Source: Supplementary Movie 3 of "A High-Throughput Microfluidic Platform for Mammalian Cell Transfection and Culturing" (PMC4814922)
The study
The authors build a PDMS chip of 280 small chambers on a glass slide spotted with lipid-DNA mixtures. HEK 293T cells loaded into a chamber can take up the DNA spotted there, and are cultured and imaged on the microscope at 37 °C.

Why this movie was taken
It is the brightfield companion to two fluorescence time-lapses of the same chamber (tdTomato and AmCyan, not shown here). The spot held four plasmids: a tdTomato transfection control, the histidine kinase DcuS, its response regulator DcuR, and an AmCyan reporter. Brightfield only, one panel, no colour marker. Chambers are about 500 µm across and 30 µm high; the DNA spot is not visible as a label. Medium is supplied from channels beside the chambers. The companion movie covers 6-53 h post transfection, about one image per hour; this one is taken to share that timing. No printed clock or scale bar. The text does not identify the round posts-like outlines inside the chamber.

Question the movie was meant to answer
What do the cells in this chamber do over about two days of culture on the chip?

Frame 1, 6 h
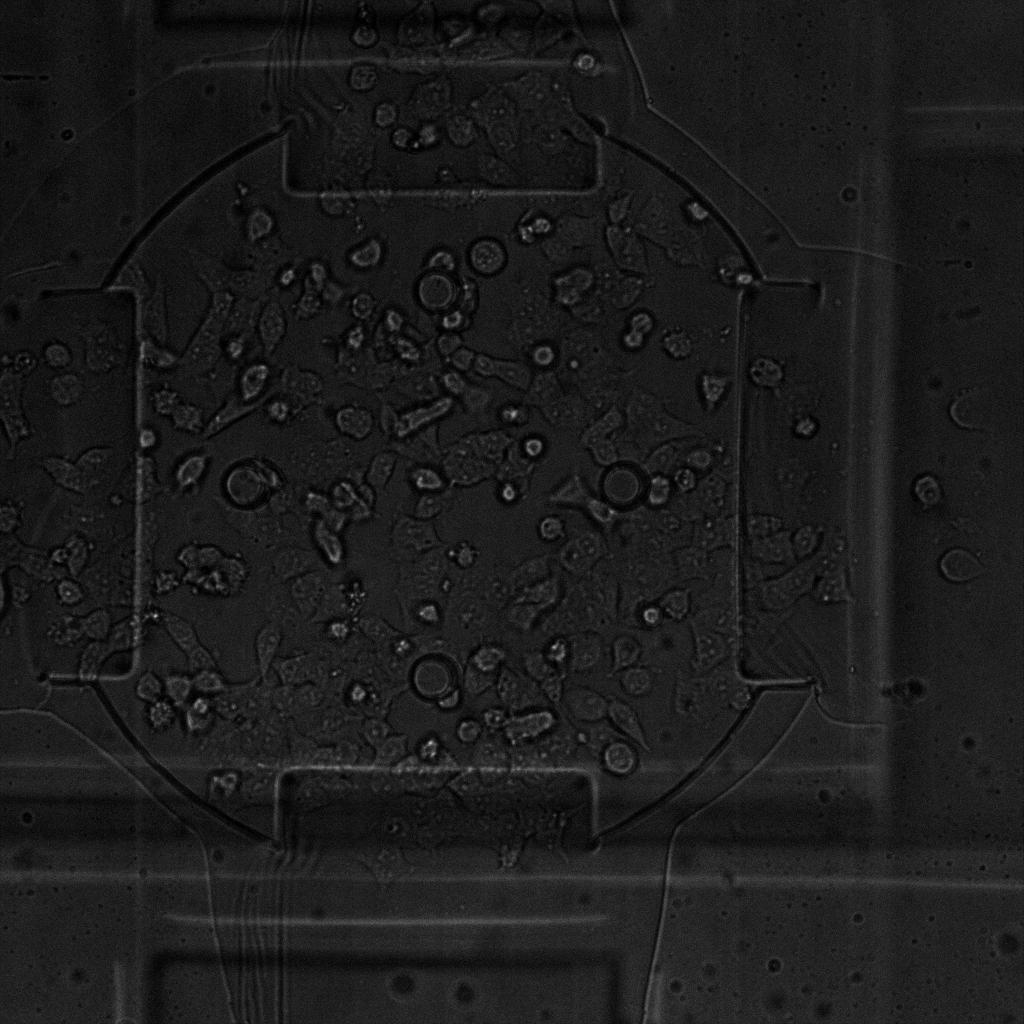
HEK 293T cells, a human kidney-derived adherent line, are growing here on glass in a shallow chamber fed with medium from neighbouring channels. In reverse transfection, cells settle on lipid-DNA complexes and take them up mainly by endocytosis; some plasmid escapes into the cytosol, and its entry into the nucleus is generally easier when the envelope breaks down at mitosis. Attachment and division therefore matter for expression as well as for growth. The plasmids encode a bacterial two-component pathway, in which DcuS would phosphorylate DcuR to drive the AmCyan reporter. Brightfield shows none of that expression, only whether the host cells attach, spread, divide or die.

At 6 h the population is attached but uneven and subconfluent. Many cells have already spread so thin that their edges barely stand out, some with visible nuclei and nucleoli, while others are spindle-shaped or clustered, with bare glass between them. Scattered among them are compact, refractile cells: the smooth round ones could be in mitosis or not yet spread, while the small, knobbly ones are probably stressed or dying, perhaps from loading or lipid toxicity. Cells also occupy the side openings, so growth is not confined to the chamber centre. The four matching, symmetrically placed rings are probably chip posts, not cells.

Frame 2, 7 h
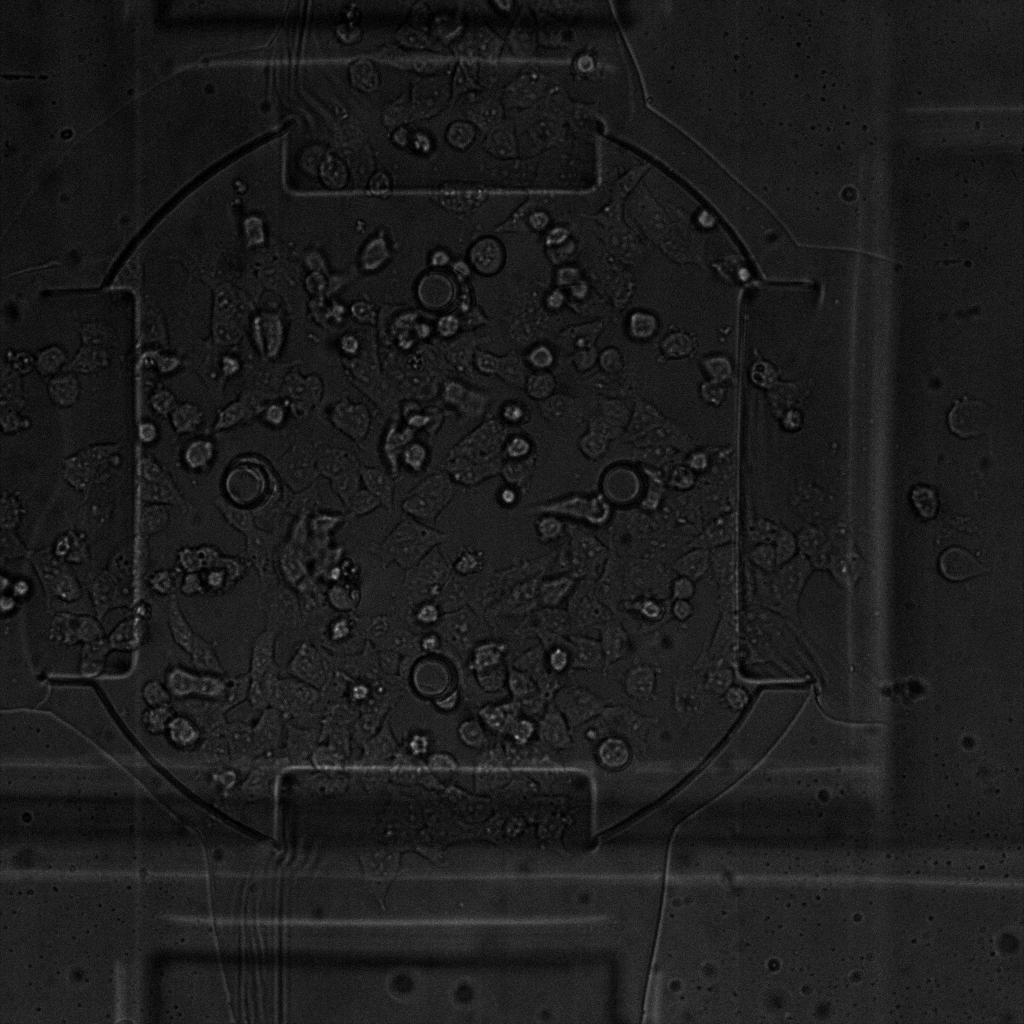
The attached HEK 293T cells are actively remodelling their contacts with glass and with each other, and spreading is advancing unevenly. Beside the left-hand post, a compact, refractile cluster has flattened into a broader, ruffled mass, and thin, angular cells now stand out on the glass to its right. Actin-driven protrusion and new integrin adhesions probably drive this flattening, though cells crawling in could also account for some of it.

Other cells go the opposite way: the spindle-shaped cell just above that post has apparently rounded up. Rounding can precede mitosis or reflect weakened adhesion. Near the lower left, a dumbbell-shaped profile could be a late division, but two touching cells would look the same at hourly sampling.

The large, smooth round cells near the upper post and lower right remain round, so they have neither visibly divided nor spread. Several small, knobbly cells also persist, consistent with lasting stress or death. Net growth is not yet evident.

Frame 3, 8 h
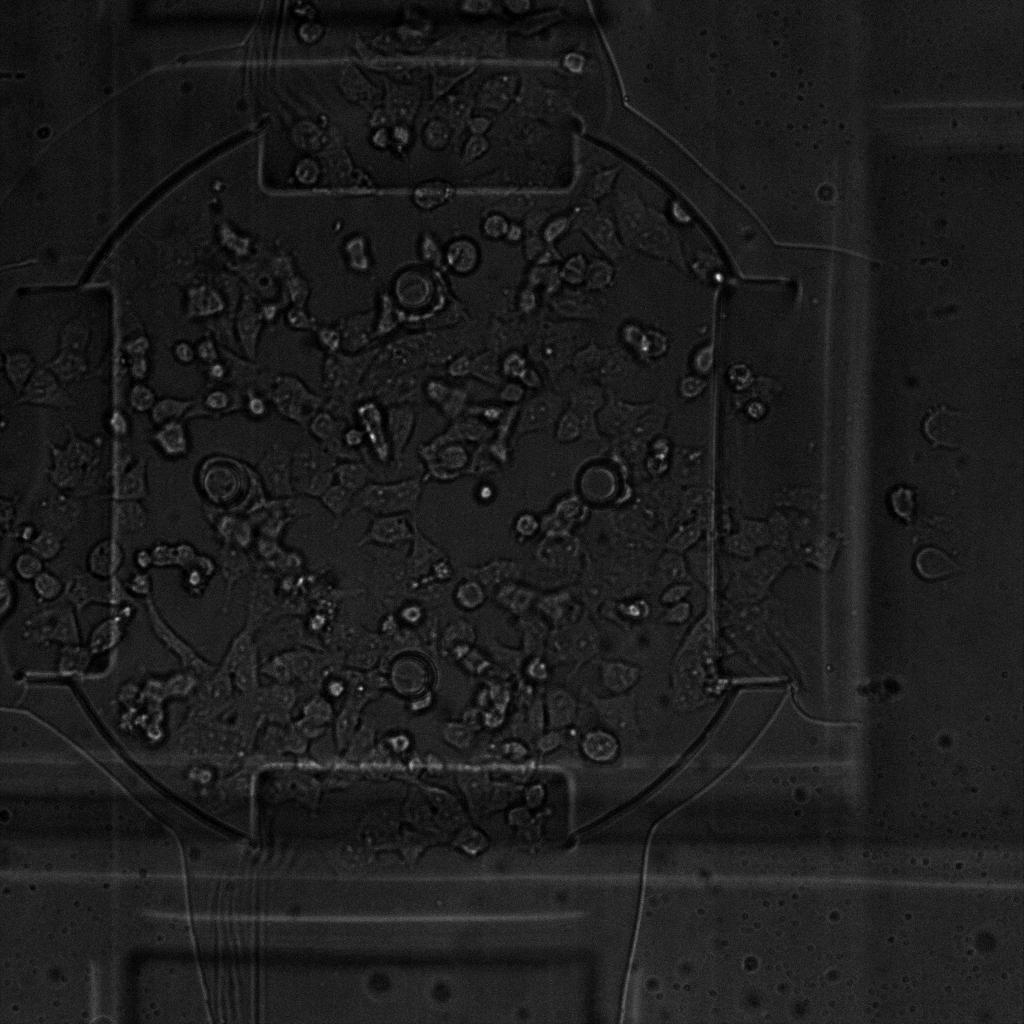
The attached HEK 293T cells are gathering into multicellular strands while adhesion keeps turning over. Beside the left-hand post, the broad ruffled mass has narrowed into a string of cells running from the post, and near the upper post formerly separate rounded cells now form an irregular chain reaching it. Migration along neighbours, held by cadherin contacts and pulled by actomyosin, probably drives this; HEK cells commonly clump this way.

Between the right-hand post and the side opening, two small, touching round cells have flattened into a lens-shaped pair. They could be recent daughters regaining adhesion after mitosis, but the division itself was not seen. Conversely, the tapered cell touching that post has lost its long process, leaving compact bodies nearby, so it probably retracted.

The large round cells near the upper post and lower right are still round after two hours, longer than mitosis usually lasts, which favours delayed spreading, mitotic arrest or poor health. The lower-left dumbbell has blended into a knobbly cluster, leaving its division unconfirmed.

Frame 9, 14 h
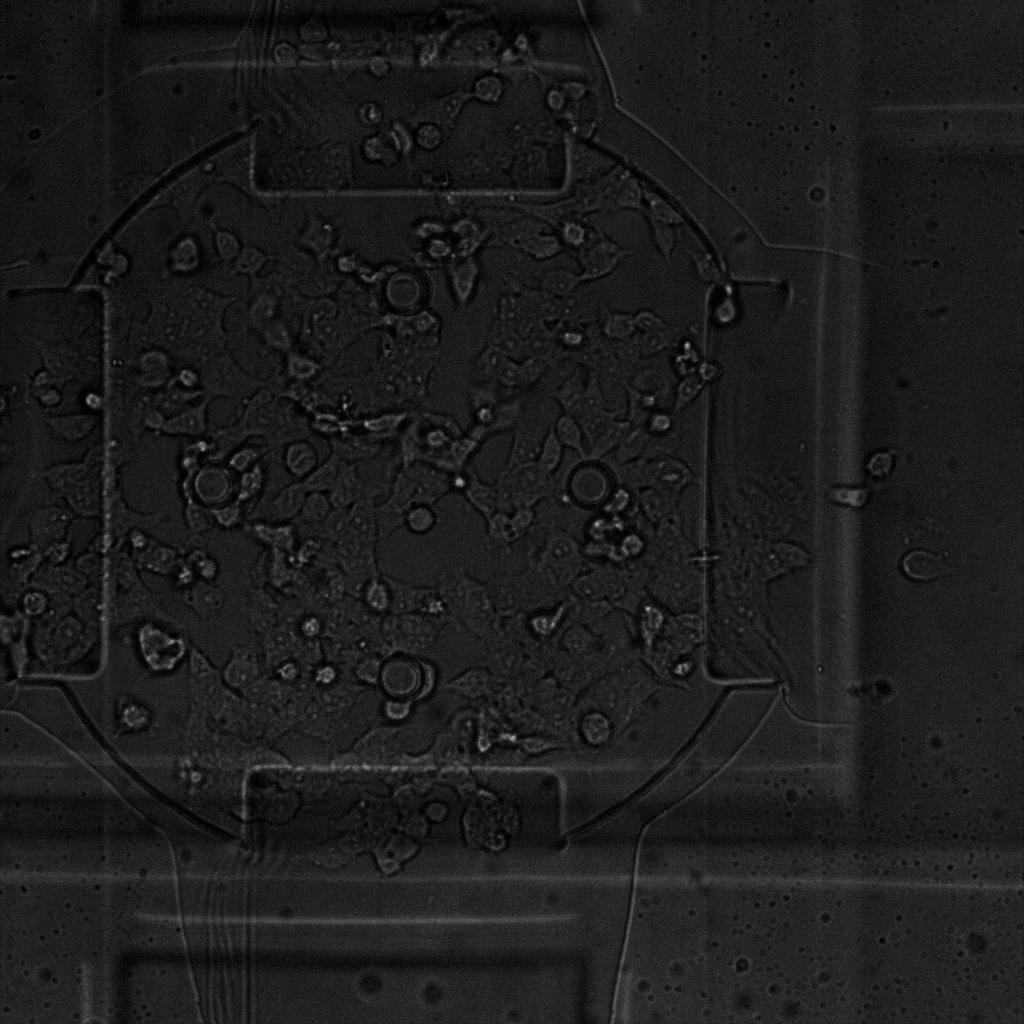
The HEK 293T cells are sorting into two states: a thin, adherent layer that now covers more of the glass, and compact cell clumps sitting among it. Broad, granular cells border one another across much of the lower chamber, and bare glass in the chamber centre has fallen modestly, from about 16% at 8 h to 12%, with gaps persisting near the middle. Continued spreading could account for most of this, but division is now visible: beside the left-hand post, a cell absent as a round body at 13 h is round at 14 h and holds two parallel bars, as separating chromosome sets would look in anaphase.

The strands prove temporary. The string running from the left-hand post kept reshaping and has now separated from it, while cells collar the post and others align into a new strand above it. Contractile pull against weak glass adhesion probably drives this turnover. The lower-left knobbly cluster elongated, then gathered into one compact clump, as cell–cell cohesion would produce.

The lower-right round cell, probably the same one throughout, remains round after eight hours, which argues strongly against normal mitosis. Its counterpart near the upper post stayed round until 13 h and is no longer identifiable within a compact cluster. A smooth round cell newly visible at the central gap could be entering mitosis or detaching.

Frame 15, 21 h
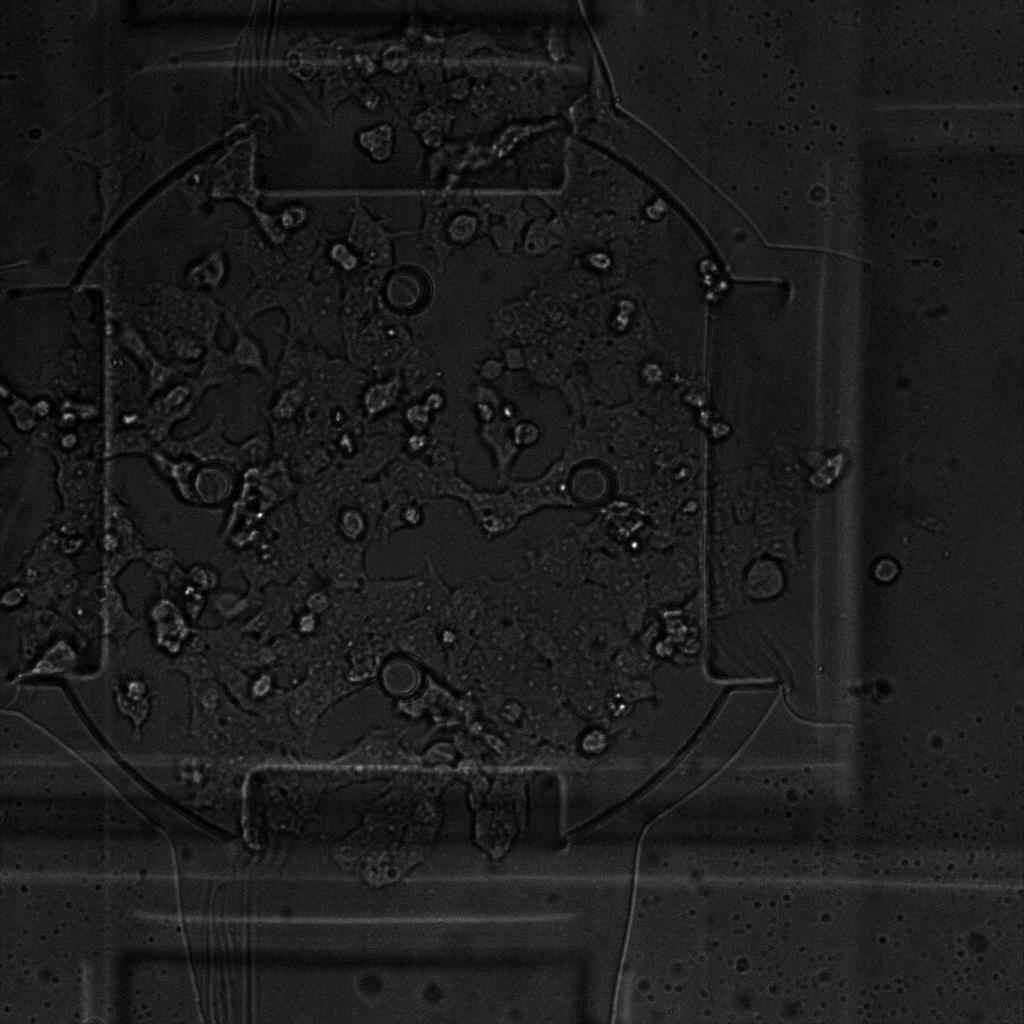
The HEK 293T population is consolidating into connected, thin sheets under tension, while some of its cells divide. Beside the lower post a cell rounded at 16 h with a bright bar across it, the look of chromosomes aligned at metaphase, and two smaller cells lay there by 17 h. Another barred cell appeared in the right-hand sheet at 20 h and was flat again an hour later. Proliferation is therefore real, although its rate is unmeasured.

Granular cells now abut across most of the right half, while cells bordering the gaps form concave edges and narrow bridges, including one from the central sheet to the right-hand post. Such arcs suggest actomyosin pulling between adhesion points, with cell–cell junctions transmitting the force. Meanwhile, the central strand broke into separate compact bodies late in the interval, and the cluster right of the left-hand post became knobbly with bright specks. This may be cell damage or fragmentation, but brightfield alone cannot establish apoptosis. The compact lower-left clump persists.

The smooth round cell at the central gap was replaced by a touching pair at 15 h, but a single round cell stood there an hour later, so that division is uncertain. In the right-hand opening, a flat cell rounded up into a large sphere in the last hour, for mitosis or as it began to detach.

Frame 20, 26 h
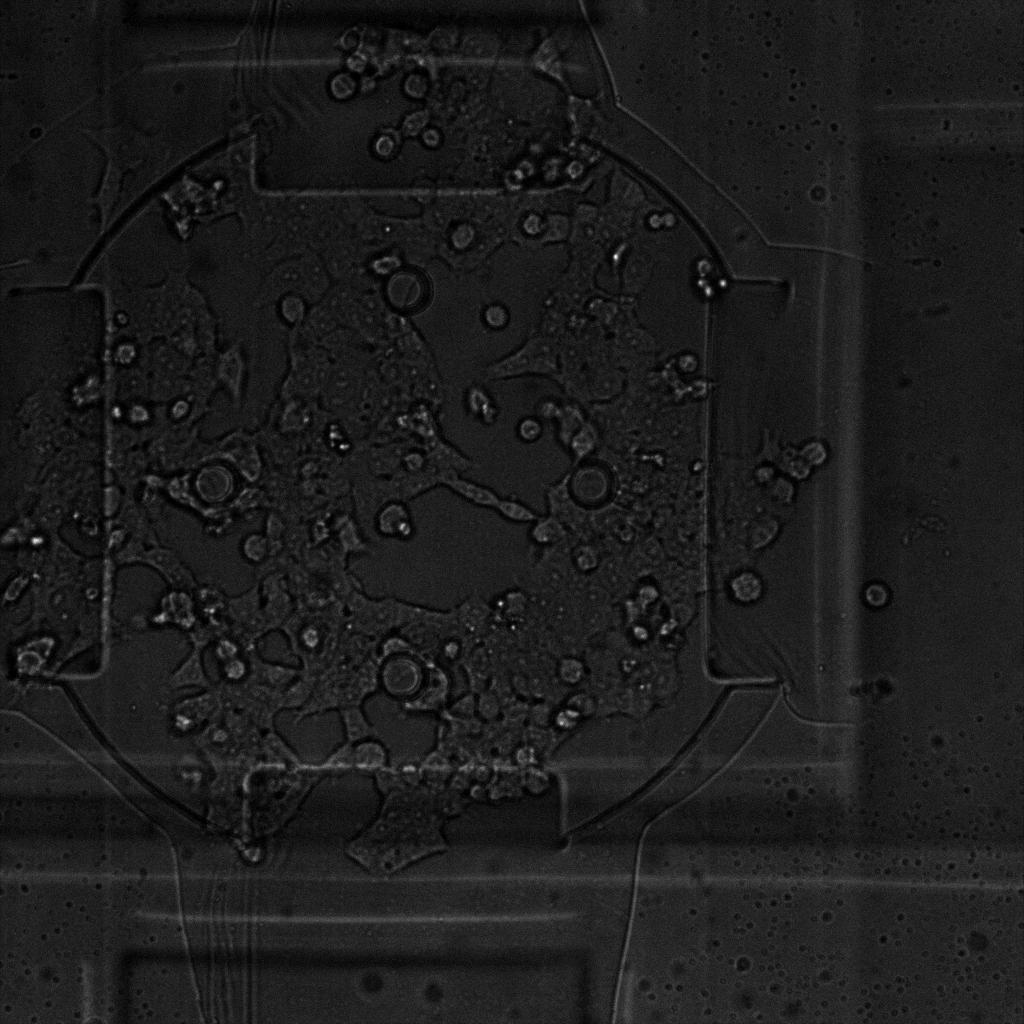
The HEK 293T sheets are contracting into a network, opening bare glass faster than spreading cells refill it. The central gap has widened, with smoother concave margins, and the bridge toward the right-hand post has thinned into a cord of spindle-shaped cells. Cells have also drawn back from the lower chamber wall on both sides. Actomyosin pull through cell–cell junctions, against weak glass adhesion, would explain this; some cell loss could contribute.

The posts act as gathering sites: within two hours, the knobbly cluster beside the left-hand post joined its collar, and the strand at the lower post wrapped around that one. Such coordinated movement weakens my earlier suggestion that the left-hand cluster was fragmenting.

In the upper opening, a strand broke into rounded bodies in the last hour, probably through lost adhesion. The large cell in the right-hand opening has stayed round for about five hours, making normal mitosis unlikely. Net growth remains undemonstrated.

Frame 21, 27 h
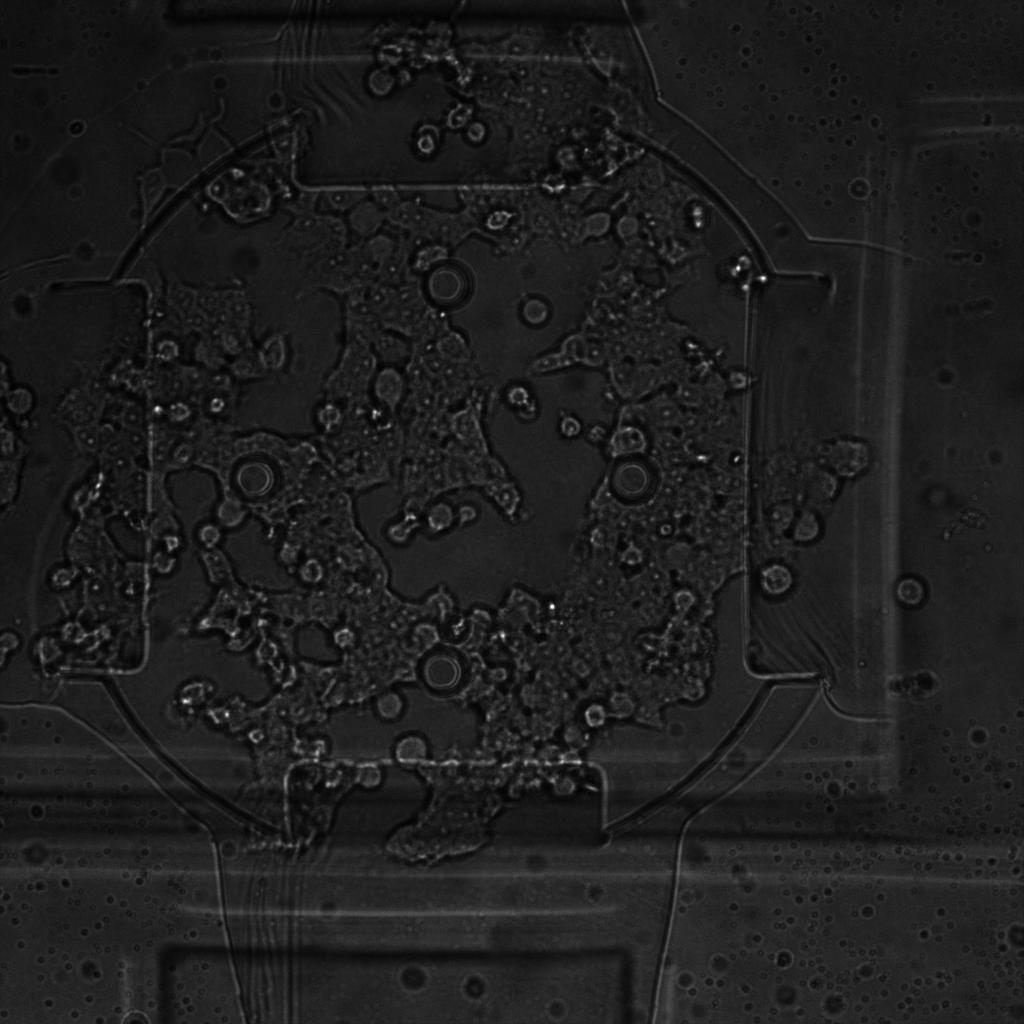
The HEK 293T network is now losing its thinnest connections, as pull within the sheets exceeds what narrow bridges can bear. The spindle-cell cord toward the right-hand post has parted within the hour: its remnant ends as a tapered tip on the central sheet, while the post side keeps a smooth margin, so the gap above and below has joined. Near the lower wall, the strand separating two bare patches has also gone, with a rounded cell left about where it met the sheet. Tension probably stripped weak adhesions or junctions and the freed cells recoiled, though active detachment would look the same.

Elsewhere cohesion holds. The knobbly collar at the left-hand post has largely merged into flatter sheet, and part of the right-hand opening's cluster has broadened, so spreading continues locally. The large round cell there and several rounded bodies in the upper opening persist. A focus change exaggerates the cells' granularity, so that alone does not show stress. Net growth is still not evident.

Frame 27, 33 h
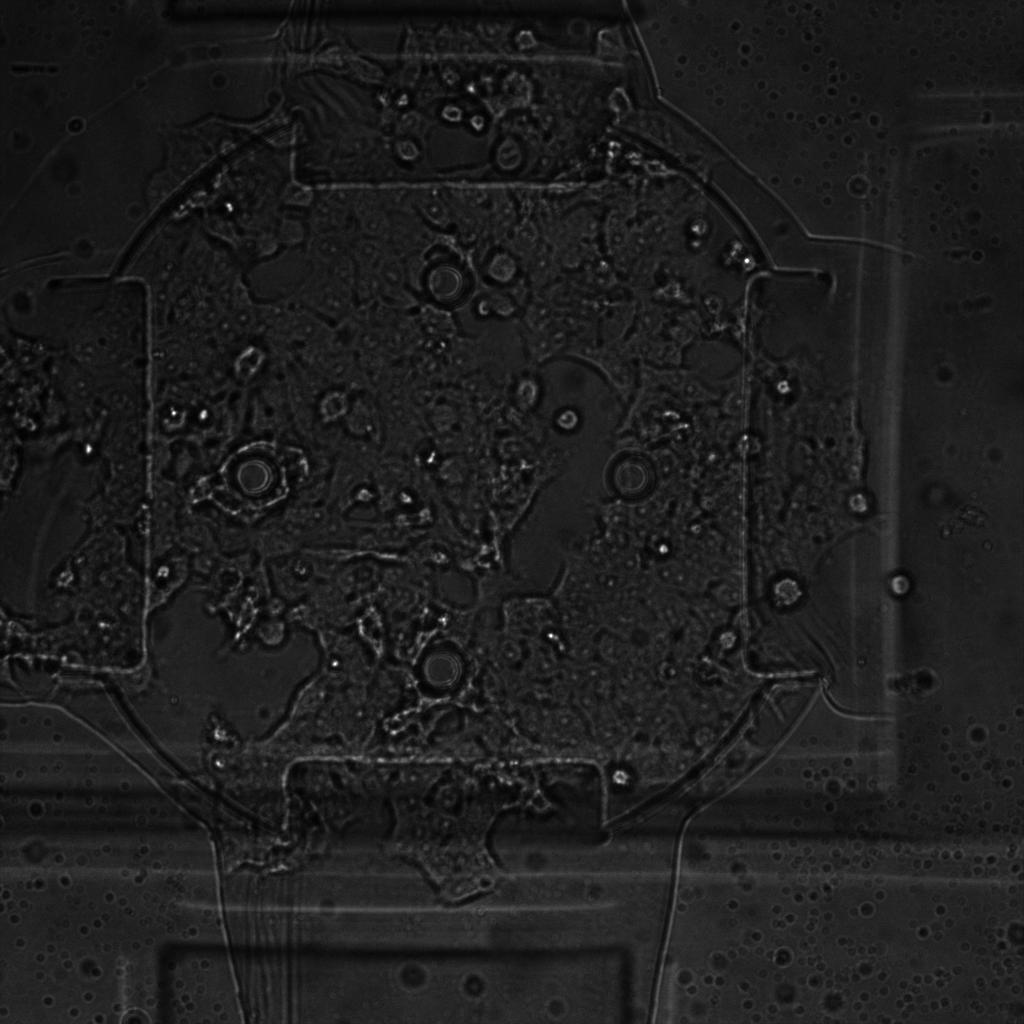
The HEK 293T population has switched from net retraction to spreading, and its separate sheets have fused into one nearly continuous layer. The retraction lasted to 29 h, when about a fifth of the chamber centre was still bare; cells then refilled it quickly, to roughly 12% bare at 31 h and 8–9% at 33 h. The upper-left gap closed mostly between 30 and 32 h, the hole below the left-hand post shrank more slowly and was nearly shut by 33 h, and cells reached the lower-right wall again. Many rounded cells gave way to flat, low-contrast ones, so actin-driven spreading, with new adhesions and junctions, is the likeliest cause at this speed; proliferation may contribute but remains uncounted. The contraction was therefore a temporary phase, not progressive loss of the layer.

Tension persists: the lower-left patch and narrowed central gap keep smooth concave margins. Cells still pile against the left-hand post, and a straight ridge has lengthened between it and the lower post since 31 h, perhaps a seam or fold under pull. The right-hand opening's cluster flattened too, but the large round cell beside it, probably the same one for about twelve hours, has turned knobbly, favouring damage over mitosis.

